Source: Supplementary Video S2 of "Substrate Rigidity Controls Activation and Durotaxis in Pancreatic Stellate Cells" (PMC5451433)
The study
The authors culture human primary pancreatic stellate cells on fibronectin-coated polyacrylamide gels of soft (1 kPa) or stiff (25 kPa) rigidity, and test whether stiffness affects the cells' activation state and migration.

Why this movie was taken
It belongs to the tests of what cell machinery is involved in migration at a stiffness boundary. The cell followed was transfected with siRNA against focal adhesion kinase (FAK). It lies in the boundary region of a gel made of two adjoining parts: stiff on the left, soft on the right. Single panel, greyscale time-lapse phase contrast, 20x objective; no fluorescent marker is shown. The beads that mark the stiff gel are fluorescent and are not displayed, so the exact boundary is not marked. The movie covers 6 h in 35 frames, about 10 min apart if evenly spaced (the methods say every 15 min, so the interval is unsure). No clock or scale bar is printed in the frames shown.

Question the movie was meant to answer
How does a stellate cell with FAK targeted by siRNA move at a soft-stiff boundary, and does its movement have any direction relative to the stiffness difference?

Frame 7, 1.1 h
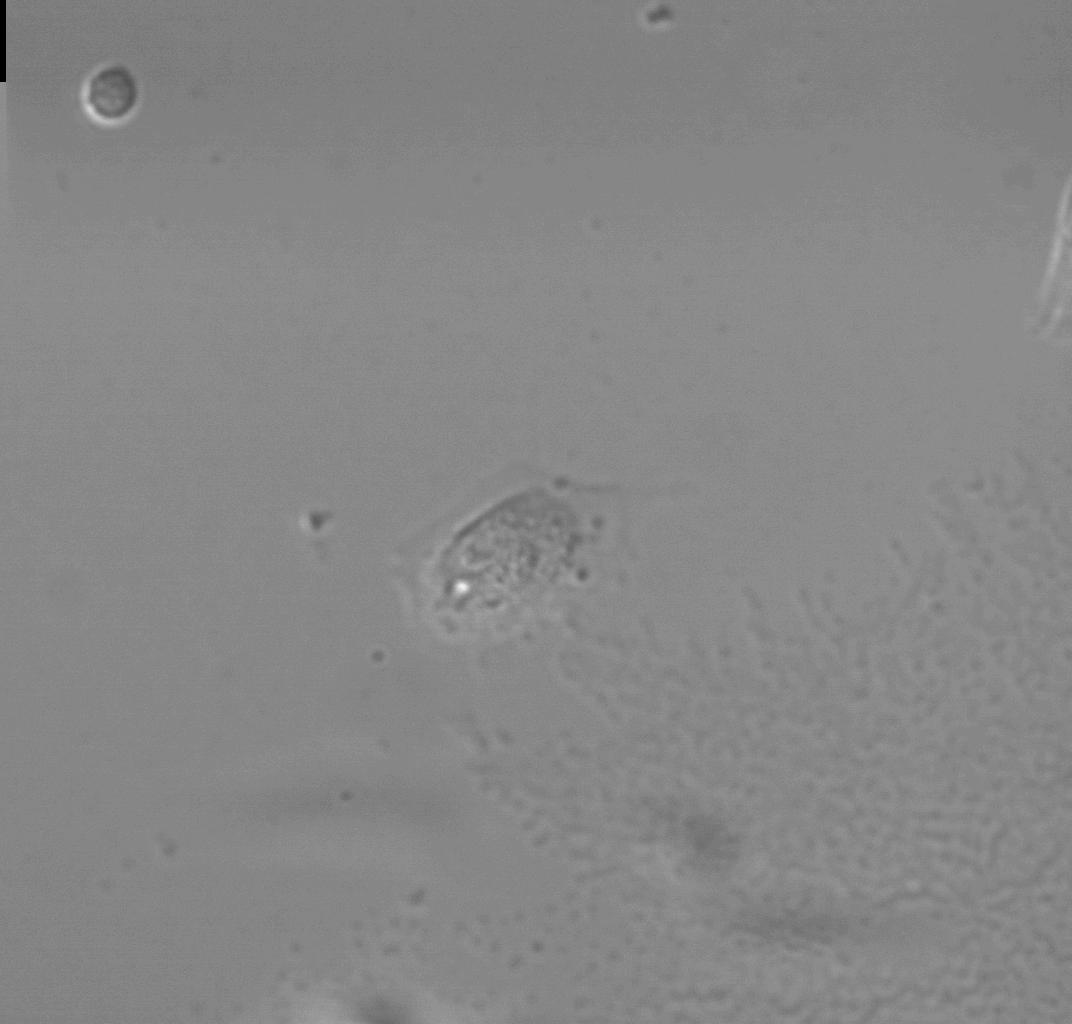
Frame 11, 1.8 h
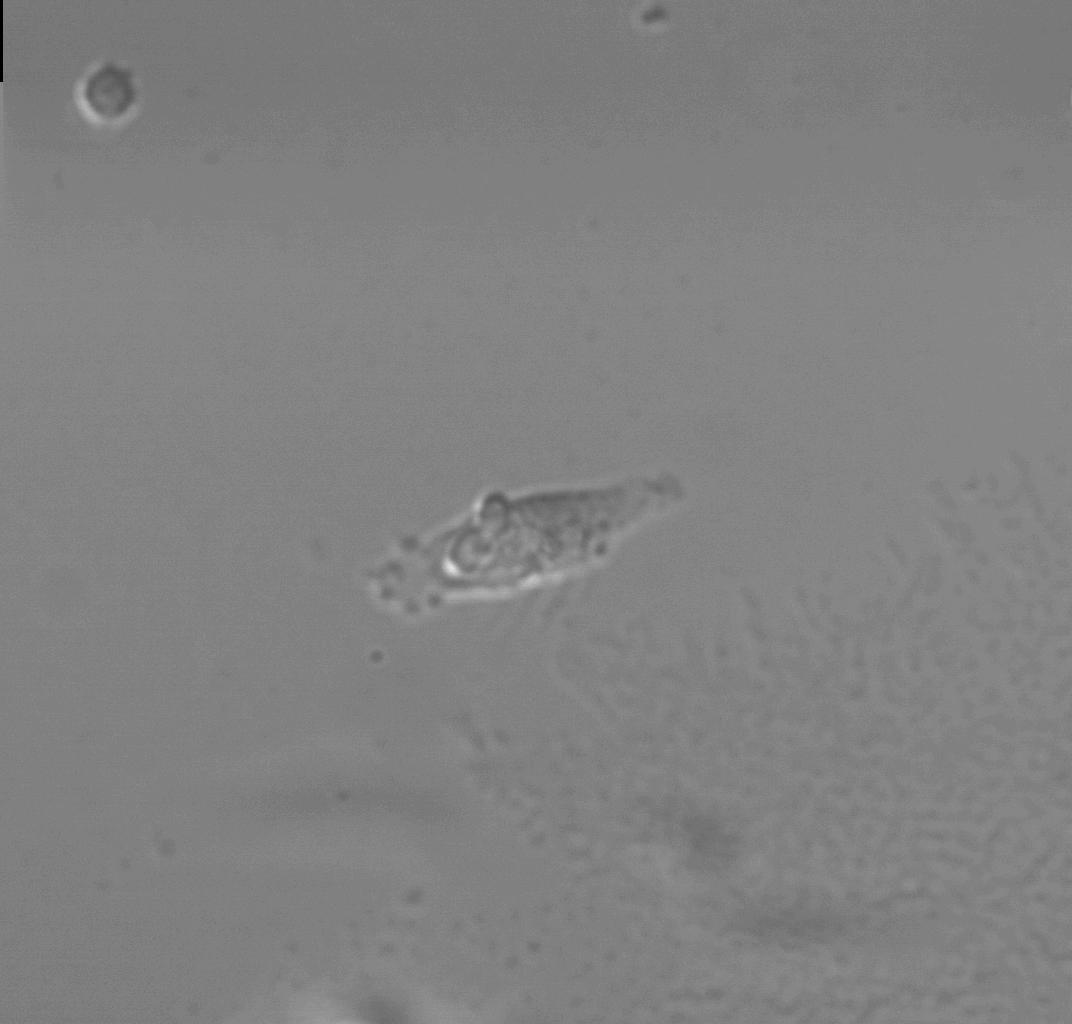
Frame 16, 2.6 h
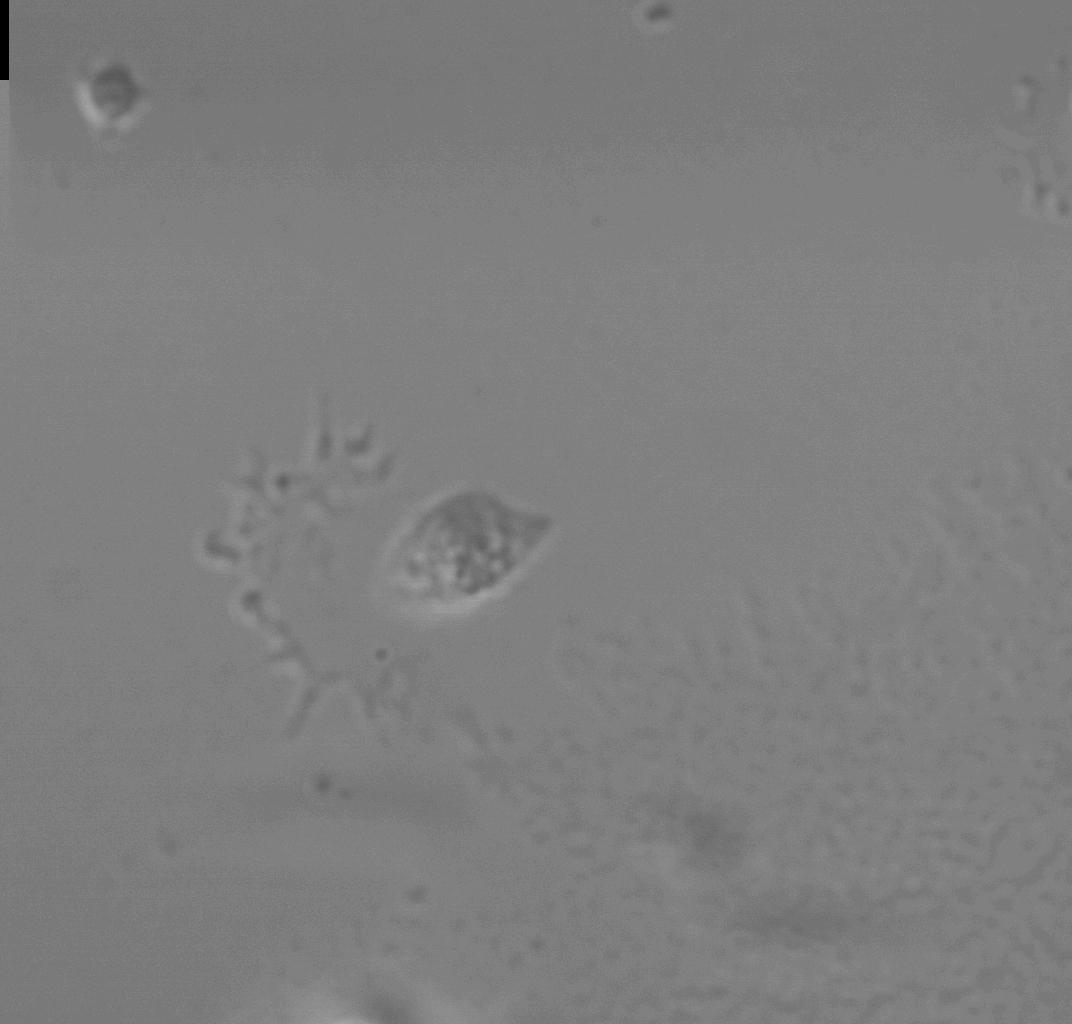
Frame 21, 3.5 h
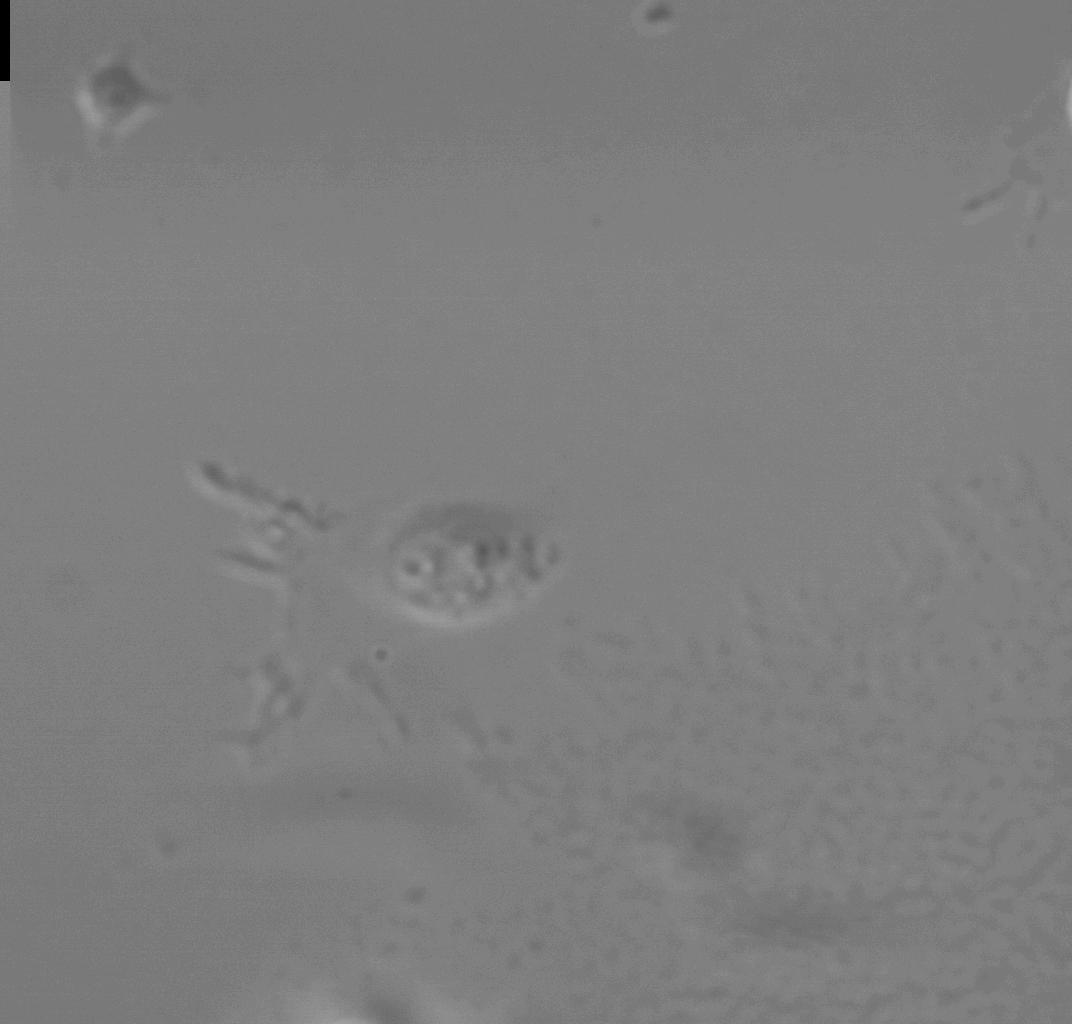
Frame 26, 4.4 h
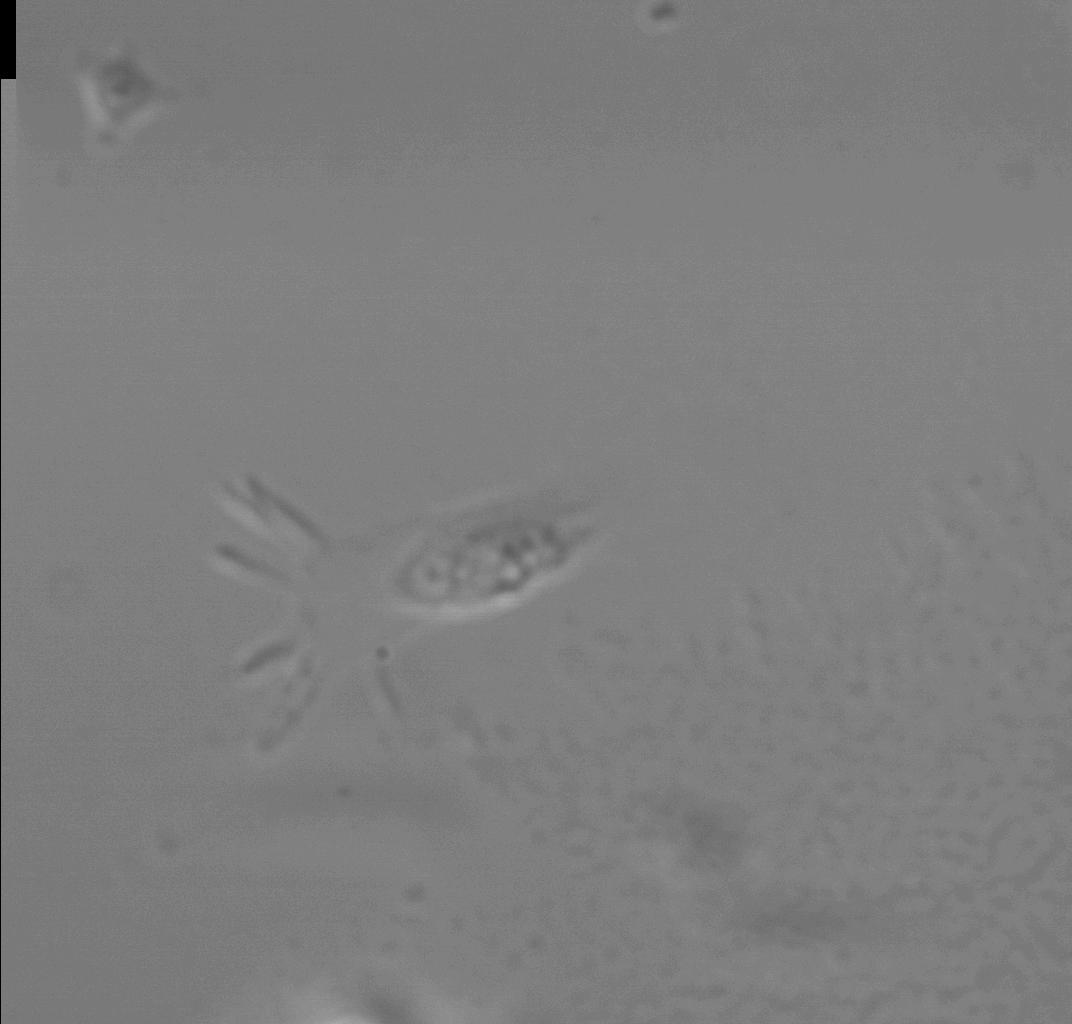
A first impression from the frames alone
The front breaks up after the tail releases, instead of surging forward. Seen: the lamella toward the stiff side is broad at 2.5 h. The soft-facing tail recoils by 2.6 h and a few new processes appear on the upper edge of the lamella in that frame. From 2.8 h the lamella then splits into lobes and spikes with no further outward reach, and the body flattens back toward the soft side. Established: in many fibroblasts, release of the tail is followed by a burst of spreading at the front. Inference: here the burst is at most one frame long and sideways. The rear anchorage may have been supplying the tension that kept this front together, so losing it weakened both ends. Reduced FAK could uncouple rear release from front renewal, but one event cannot show that. The lamella already carried spikes at 2.5 h, so its break-up may have begun before the release.

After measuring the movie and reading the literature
Front stalls and roughens as the tail retracts
In one FAK-siRNA cell the front stopped advancing and became ragged as the tail snapped in, but its spikes were already there and one control cell also forked its front at one of two tail releases, so the cause, and any role of FAK, remain untested.

The cause cannot be tested here: there is one tail release in one FAK-siRNA cell, sampled about every 10 minutes, with no adhesion or membrane marker. What can be checked is the sequence, and it is partly as described.

After alignment on the static background, the soft-facing tail recoils 135 pixels between frames 15 and 16, having slipped about 30 pixels in the interval before. The stiff-facing front had been advancing fast, gains 11 pixels across the recoil and then stops. The body lurches about 90 pixels toward stiff, rounds by frame 17 and drifts back. From frame 17 the edge is far rougher, and by frames 20-23 it is concave between fixed spikes.

Two details differ from the first reading. The sideways extension lasts four frames, not one, so front area peaks about 16% above frame 15 after the recoil. And the spikes are not new: about 8 tips are present before the recoil and 9 after, depending somewhat on threshold. What changes is the membrane between them.

The control cell in S1 gives mixed evidence. It releases its tail twice. Around the second release its front is forked and it then rounds, so forking is not peculiar to the FAK-siRNA cell. But after both releases it gained ground and kept it. That goes against calling the stall ordinary for these cells, and leaves a FAK effect open with one cell on each side. The blebbistatin cell in S3 cannot be used.

In the same field, a neighbour's front appears at frame 15 and fragments by frame 18. A shared cue is possible, but that neighbour's tail is out of view.

My reading, about 60% likely, is an ordinary cycle: detachment, lurch, rounding, and withdrawal of membrane between points that look fixed. Anchoring is inferred. Rounding with retraction fibres after partial adhesion loss is known, though after enzymatic detachment. The nearest FAK study found tails failing to retract, not this.

The paper does not discuss the event, but Figure 5b shows stills from it. By eye, its panels appear in the order of movie frames 25, 31, 1, 7, 13, 19, so its time labels conflict with the movie. The movie itself runs continuously, so the order of frames 15-21 stands.

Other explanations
(1) Lost rear tension broke up the front (first reader), ~13%. For: roughness 21 to 42 px after recoil. Against: tips already present; recoil and front arrest fall in the same interval, so cause and order are unresolved.
(2) Shared cue over the field, ~13%. For: neighbour and followed cell both pull in during frames 1-8; the neighbour's front appears at 15 (612, 2275, 4856 changed px in 15-17) and goes to 8 pieces by 18, gone by 24; the small round cell grows processes from ~15-19. Against: 2-3 cells; the round cell changes gradually; the neighbour's tail is out of view and may also have released.
(3) Reduced FAK uncouples rear release from front gain, ~12%. For: S1 gained ground at 2 of 2 releases (body 524 to 443 px at frames 41-51; 383 to 206 at 80-90, still 201 at 104, then 132), while the FAK-siRNA cell gained ~90 px then gave it back (1 of 1). Against: one cell each, knockdown unverified in this cell, forking also in S1, S1 has a narrow front and 15 min sampling.
(4) Focus, drift or splice artefact, <2%.

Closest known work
PMC10165398 (opened at passages), nearest: partial de-adhesion of interphase cells triggers actomyosin rounding, more adhesion loss and retraction fibres. Same: partial detachment, rounding, processes left behind. Differs: enzymatic detachment, no migrating cell or tail release. Left as new: only a spontaneous example in one PSC.
PMC7463699 (opened at passages): FAK-depleted Rat2 fibroblasts fail to make a stable rear; some halt the front and protrude at the old tail. Same: FAK loss, stalled front, later tail-side extension. Differs: there the tail fails to retract.
Abstract openings only: PMC6863396 (rear retraction and membrane tension in durotaxis); PMC2684528 (Nudel and FAK in nascent adhesions).
Retraction-induced spreading is established knowledge; my searches found no open paper on it.

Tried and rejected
First mask lost the lamella at frame 15; replaced by background-subtracted sectors. Its body track is erratic after ~frame 28. Frame 18 leftmost reach is a particle. Spike count varies with threshold (frame 15: 8, 8, 11). Automatic S1 body track failed at frames 8 and 22, and its front mask misses the faint fork at frame 85, read by eye. My earlier statement that the control does the same was too broad: it forks in 1 of 2 releases and gains ground in both. Frame reordering suggested by Fig 5b rejected for frames 15-21. Eight of the ten allowed searches were used.

